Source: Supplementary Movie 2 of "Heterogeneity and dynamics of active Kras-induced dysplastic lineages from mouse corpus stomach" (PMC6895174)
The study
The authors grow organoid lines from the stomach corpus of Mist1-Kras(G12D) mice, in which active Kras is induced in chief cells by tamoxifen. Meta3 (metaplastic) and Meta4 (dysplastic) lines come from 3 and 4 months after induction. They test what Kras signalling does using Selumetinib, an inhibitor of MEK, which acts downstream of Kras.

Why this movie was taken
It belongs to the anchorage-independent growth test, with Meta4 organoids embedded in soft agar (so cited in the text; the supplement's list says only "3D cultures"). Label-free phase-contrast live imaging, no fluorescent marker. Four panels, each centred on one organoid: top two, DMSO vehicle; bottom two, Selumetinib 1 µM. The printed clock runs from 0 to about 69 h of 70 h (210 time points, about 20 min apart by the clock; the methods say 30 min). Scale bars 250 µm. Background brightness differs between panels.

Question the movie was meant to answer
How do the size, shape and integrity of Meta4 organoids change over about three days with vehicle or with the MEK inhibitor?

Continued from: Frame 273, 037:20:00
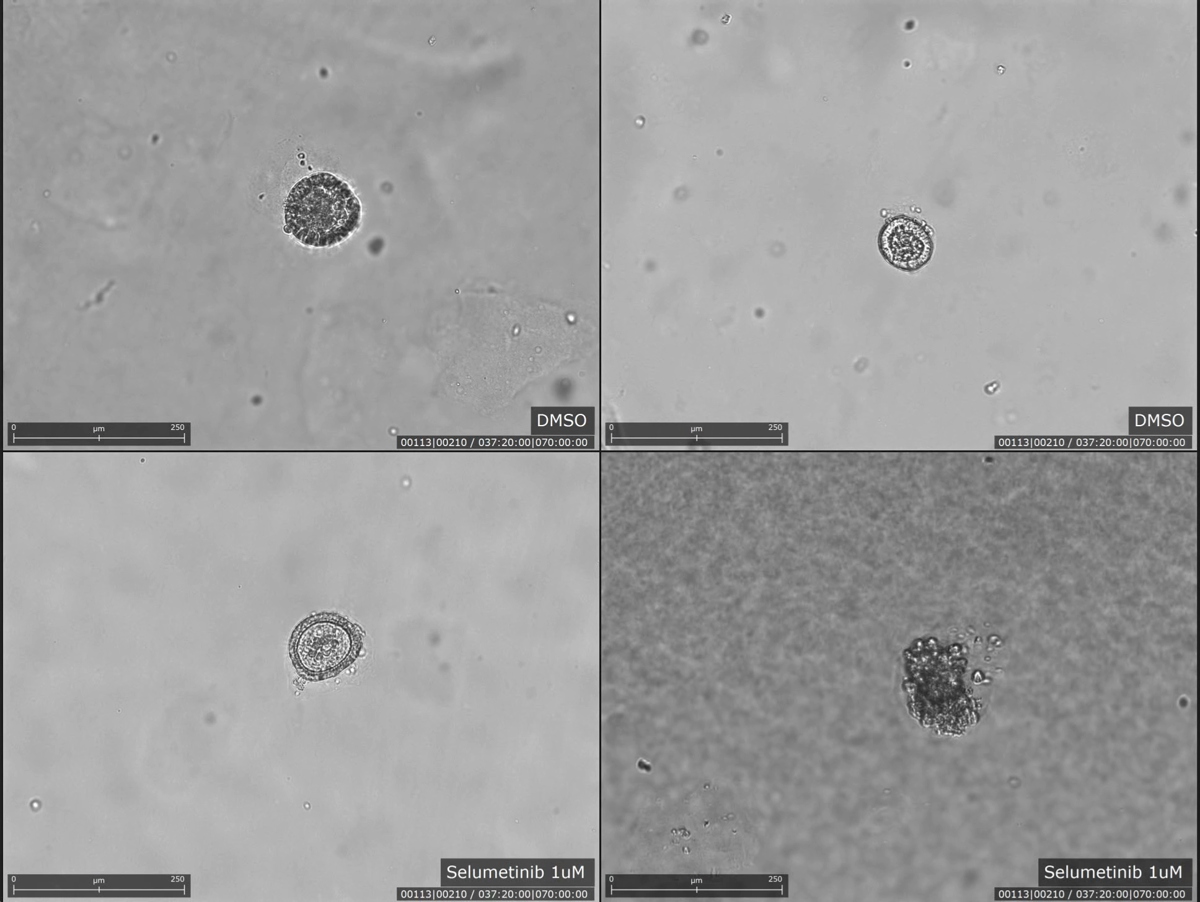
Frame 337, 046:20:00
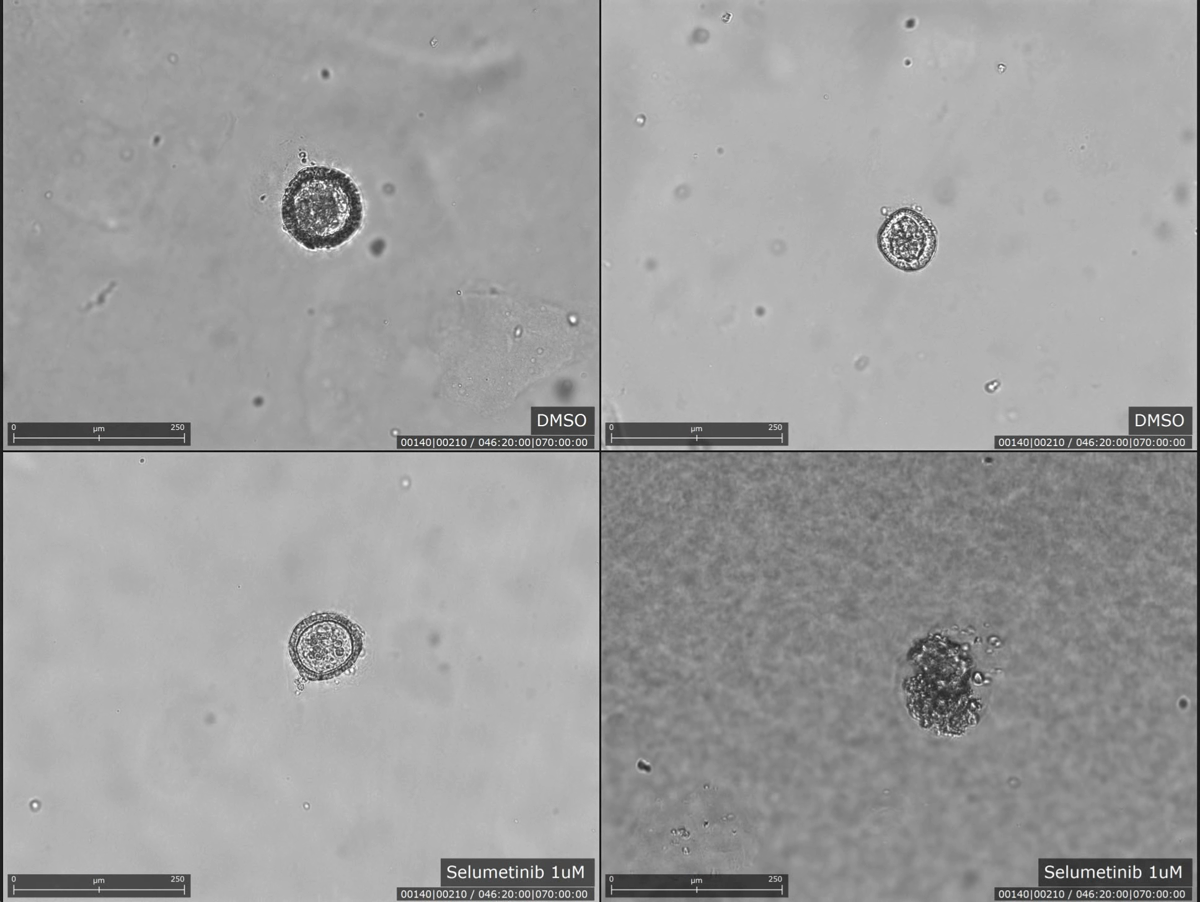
The larger vehicle organoid opens a clear lumen inside the tall-celled wall it had already built. Its centre gradually clears from about 40 hours, and by 46 hours the wall, 18–19 µm deep, encloses a brighter, granular interior. Its width rises from about 106 to 118 µm, now above its starting size. Polarised cells probably pump ions and fluid inward, perhaps while core cells die; the remaining granules could be shed cells or mucus. Nearby debris keeps its focus, so a focus shift is unlikely to explain the hollowing. The wall does not thin as the lumen opens, so new tissue is probably added alongside fluid. The smaller vehicle organoid also expands, to about 85 by 95 µm, keeping its walled form.

The intact Selumetinib organoid holds its size, near 105 µm, with its layered wall at about 15 µm, so the growth contrast strengthens. The other draws in at one flank, so that a waist begins to divide the clump into two lobes, without re-forming a continuous wall or dispersing further. Because its sibling remains intact, MEK inhibition alone does not explain that collapse.

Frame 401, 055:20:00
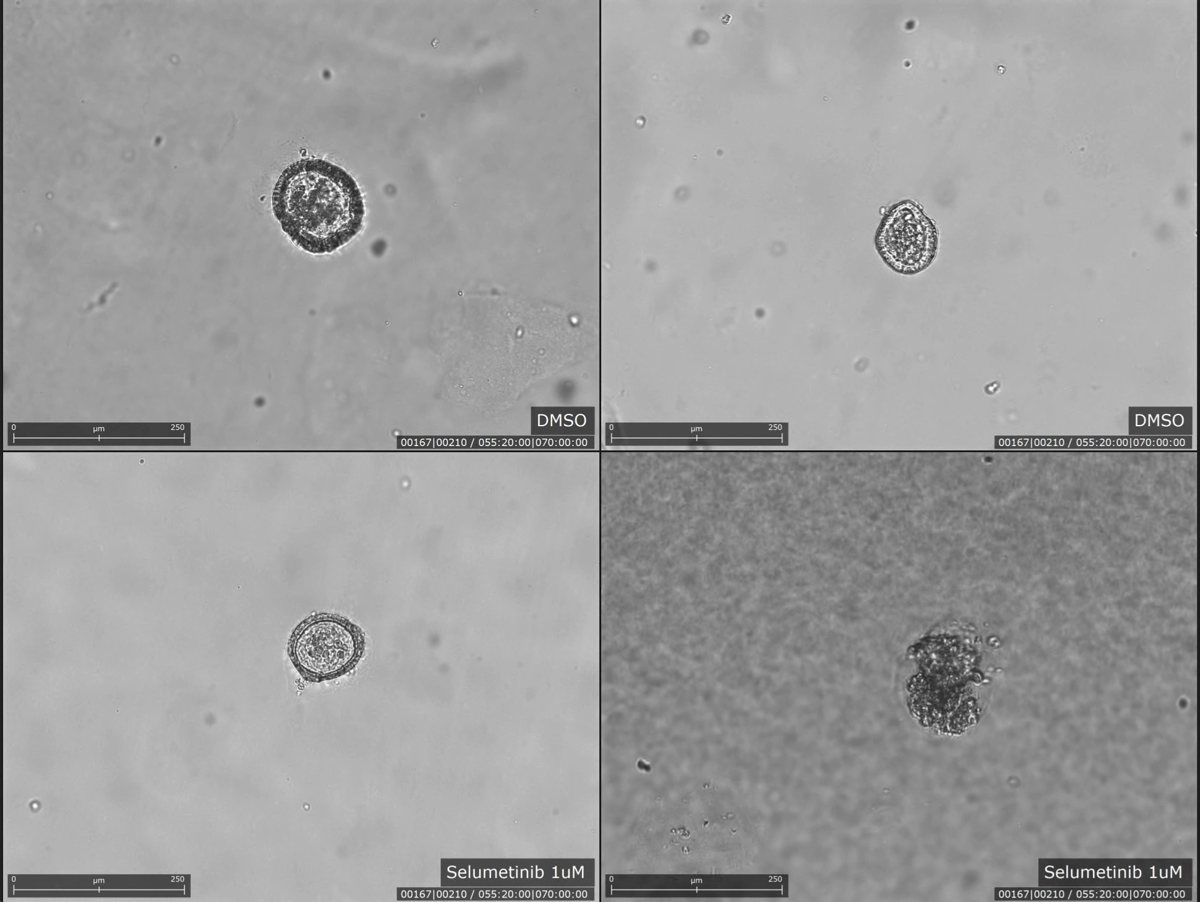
The larger vehicle organoid is growing as an epithelium, not simply inflating. It widens steadily from about 118 to 125 by 140 µm while its wall stays roughly 18–20 µm thick around an enlarging, granule-filled lumen. In section, wall and lumen each gain about a quarter. Fluid pressure alone should stretch and thin the wall, so the epithelium has probably added material by cell division and cell enlargement, helped by continued secretion, although one focal plane cannot measure volume.

The smaller vehicle organoid lengthens from about 95 to 110 µm but barely widens, forming a blunt tip from about 51 hours. Local proliferation, cell rearrangement or turning could produce this shape.

The intact Selumetinib organoid gives the contrasting case. It remains near 105–107 µm, while its wall thins to about 13–14 µm and its lumen widens by about a tenth in section. Its outline thus grows little and its wall gains no visible material, as expected if MEK inhibition restrains growth while the cells can still secrete and keep a sealed lumen. Its sibling's waist deepens between its two lobes, and a pale fringe spreads at one end, perhaps from swollen, dying cells or released mucus. It shows no sign of recovering a continuous epithelium.

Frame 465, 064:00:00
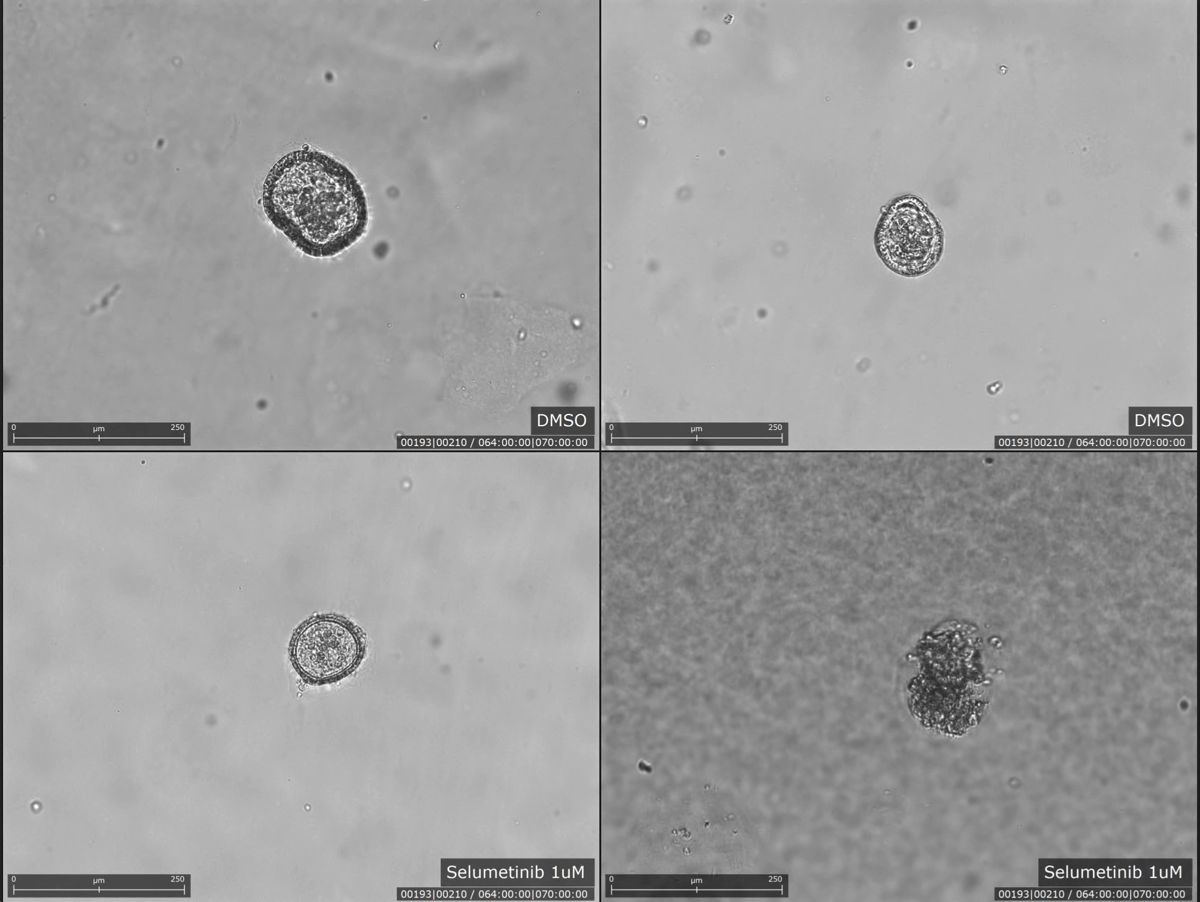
The larger vehicle organoid keeps expanding, now more through its lumen than by wall growth. It enlarges steadily from about 125 by 140 to 135 by 165 µm; its lumen gains about half again in section while the wall gains little, and the cavity fills with granules, probably shed cells and mucus. Its wall stays continuous, mostly 16–20 µm deep and slightly thinner in places than before. Secretion and some stretching therefore probably share the work with cell division, a more mixed picture than in the last interval. One flank becomes flattened, even slightly indented, so expansion is uneven around the wall.

The smaller vehicle organoid now widens as well as lengthens, from about 90 by 110 to 100 by 120 µm, and its tip broadens into a dome. The tip was thus not the start of a lasting outgrowth.

The intact Selumetinib organoid edges up only to about 109 µm. Its wall thins further, to about 12–13 µm, as the lumen widens, so slow filling rather than added tissue probably explains the gain, consistent with growth arrest. Its sibling stays a two-lobed clump, its units becoming finer and less distinct, probably dead cells degrading, and the pale fringe at one end swells into a translucent dome. No epithelium re-forms.

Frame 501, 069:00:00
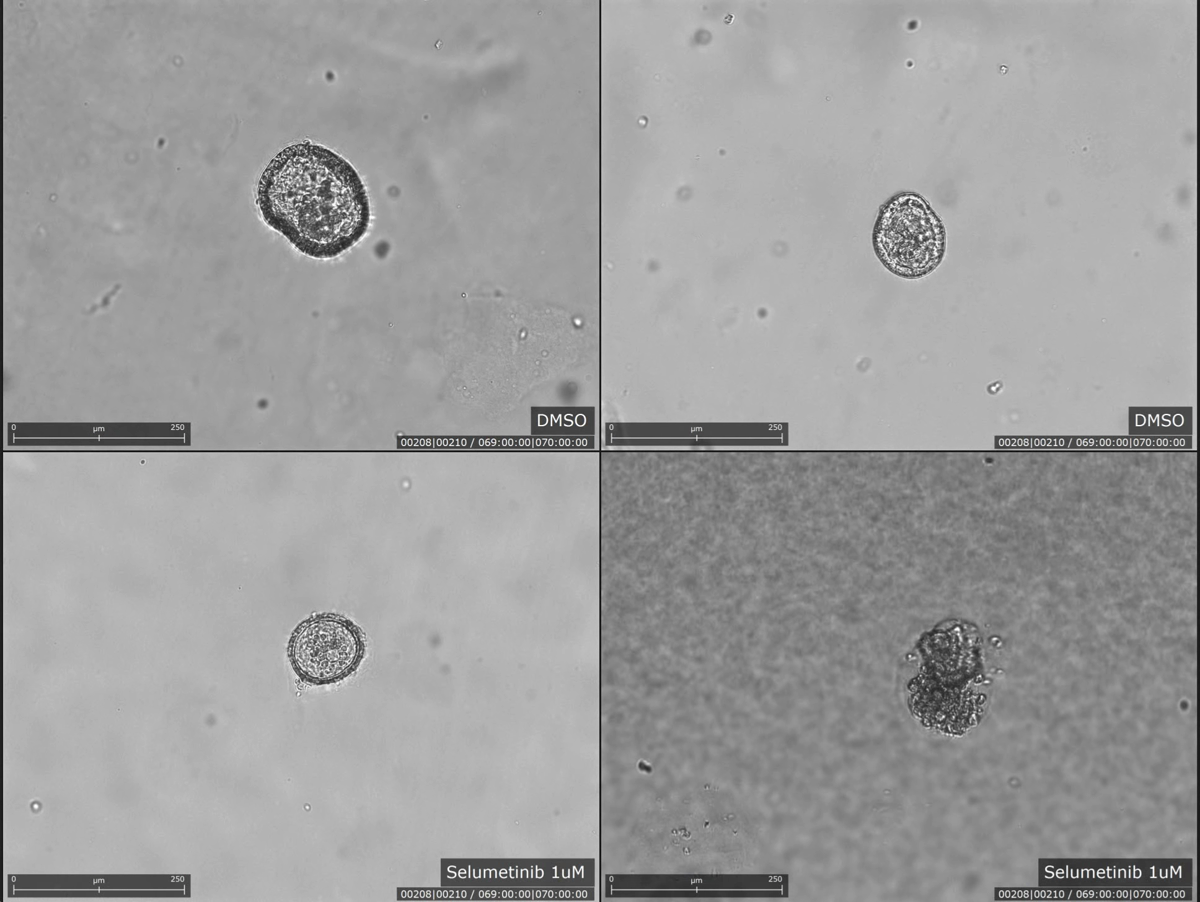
The vehicle organoids are still growing, and the larger one is now bending its epithelial wall as it enlarges. It reaches roughly 145 by 175 µm while its flattened flank deepens into a clear notch, with the wall continuous through it and about 19 µm deep. In section, wall and lumen now gain by a similar fraction, so tissue is probably being added again. Lumen pressure alone should round the shell; in pancreatic organoids, high proliferation with low lumen pressure gives complex lumen shapes (PMC12807866), so a low pressure may let the growing wall buckle here, or local contractility or gel resistance may hold that flank back. The smaller vehicle organoid grows to about 105 by 125 µm as a smooth, filled oval.

The intact Selumetinib organoid stays near 110 µm, with its thin wall at about 13 µm. Its sibling's waist sharpens and one lobe becomes rounder; surviving cells could be pulling together, but passive settling is equally possible, and no continuous wall re-forms.

Over 69 hours, both vehicle organoids more than double their cross-section, while the intact treated one ends about a sixth below its start and the other does not grow as organised epithelium. This fits MEK-dependent growth, but with two organoids per condition it remains suggestive, and the single collapse cannot be assigned to the drug.

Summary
Meta4 organoids are balls of dysplastic corpus epithelium driven by Kras(G12D), which signals through RAF, MEK and ERK; Selumetinib blocks MEK. All four organoids first contract: by about six hours both treated ones have lost about a fifth of their cross-section, and the vehicle ones 14% and 7%. The smaller vehicle organoid may begin to grow between 20 and 29 hours and the larger at about 30. By 20–29 hours the larger has a radially striped wall of tall cells; its lumen clears from about 40 hours, and by 69 hours it has gone from about 105 to 145 by 175 µm, with one flank notched. The smaller goes from about 70–75 to 105 by 125 µm. Cell division and lumen secretion probably both contributed.

The Selumetinib organoids diverged. One contracted from about 120 to 105 µm, showed a wall by 11–14 hours and ended near 110 µm, its wall thinning from about 18 to 13 µm as its lumen widened. The other contracted mostly within two hours, loosened at its surface by 8–11 hours, lost its overall form by 24–29 hours and ended as a two-lobed clump, probably of dying cells.

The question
The movie answers partly. With vehicle, both organoids stay intact, become walled ovals or hollow balls, and more than double their cross-section, almost all of it after about 30 hours (compare 0, 28:40, 55:20 and 69:00). With Selumetinib, neither grows as organised epithelium: one keeps a smooth wall and ends about a sixth below its starting cross-section, while the other breaks apart (10:40, 28:40, 55:20). This fits MEK-dependent growth. The paper's other movie, whole gel domes of organoids, agrees: most vehicle organoids enlarge strongly, while treated ones mostly stay intact and enlarge little, their contents gathering into dark cores. One large vehicle organoid there shrinks into a dark mass, so collapse also happens without the drug. The effect on integrity is therefore unclear. Two organoids per condition, different starting sizes, one focal plane and no death or proliferation marker limit the conclusion; dependence on anchorage is not tested, since this movie shows no matrix-attached comparison.

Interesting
1. Two ways of widening a lumen appear. From 46 to 69 hours the larger vehicle organoid keeps its wall 18–20 µm deep, so wall and lumen both gain area in section. From 20 to 69 hours the intact Selumetinib organoid's lumen gains about half in section while its wall thins and its outline grows little. Secretion and epithelial organisation may be separable from MEK-dependent tissue growth. Confidence is moderate. Staining for ZO-1, ezrin, EdU and phospho-ERK, with three-dimensional volumes, would test it.

2. The treated organoids may differ in their need for MEK signalling, or one may have been damaged already, since it began with the most shed bodies and contracted fastest. In KRAS-mutant colorectal organoids, combined EGFR and MEK inhibition mainly arrested the cell cycle with little death (PMC5127645). Confidence is low. Live caspase-3/7 and ERK reporters in many organoids, filmed before and after drug addition, would separate these; adding a caspase inhibitor would show whether apoptosis drives the breakup.

3. The larger vehicle organoid's flank flattens by 64 hours and is notched by 69 hours while its wall stays continuous. Uneven growth, low lumen pressure, local contractility or gel resistance could bend it. Confidence that it bends is fairly high, but low for the cause. Three-dimensional imaging with EdU and myosin labelling, blebbistatin, and gels of different stiffness would help.

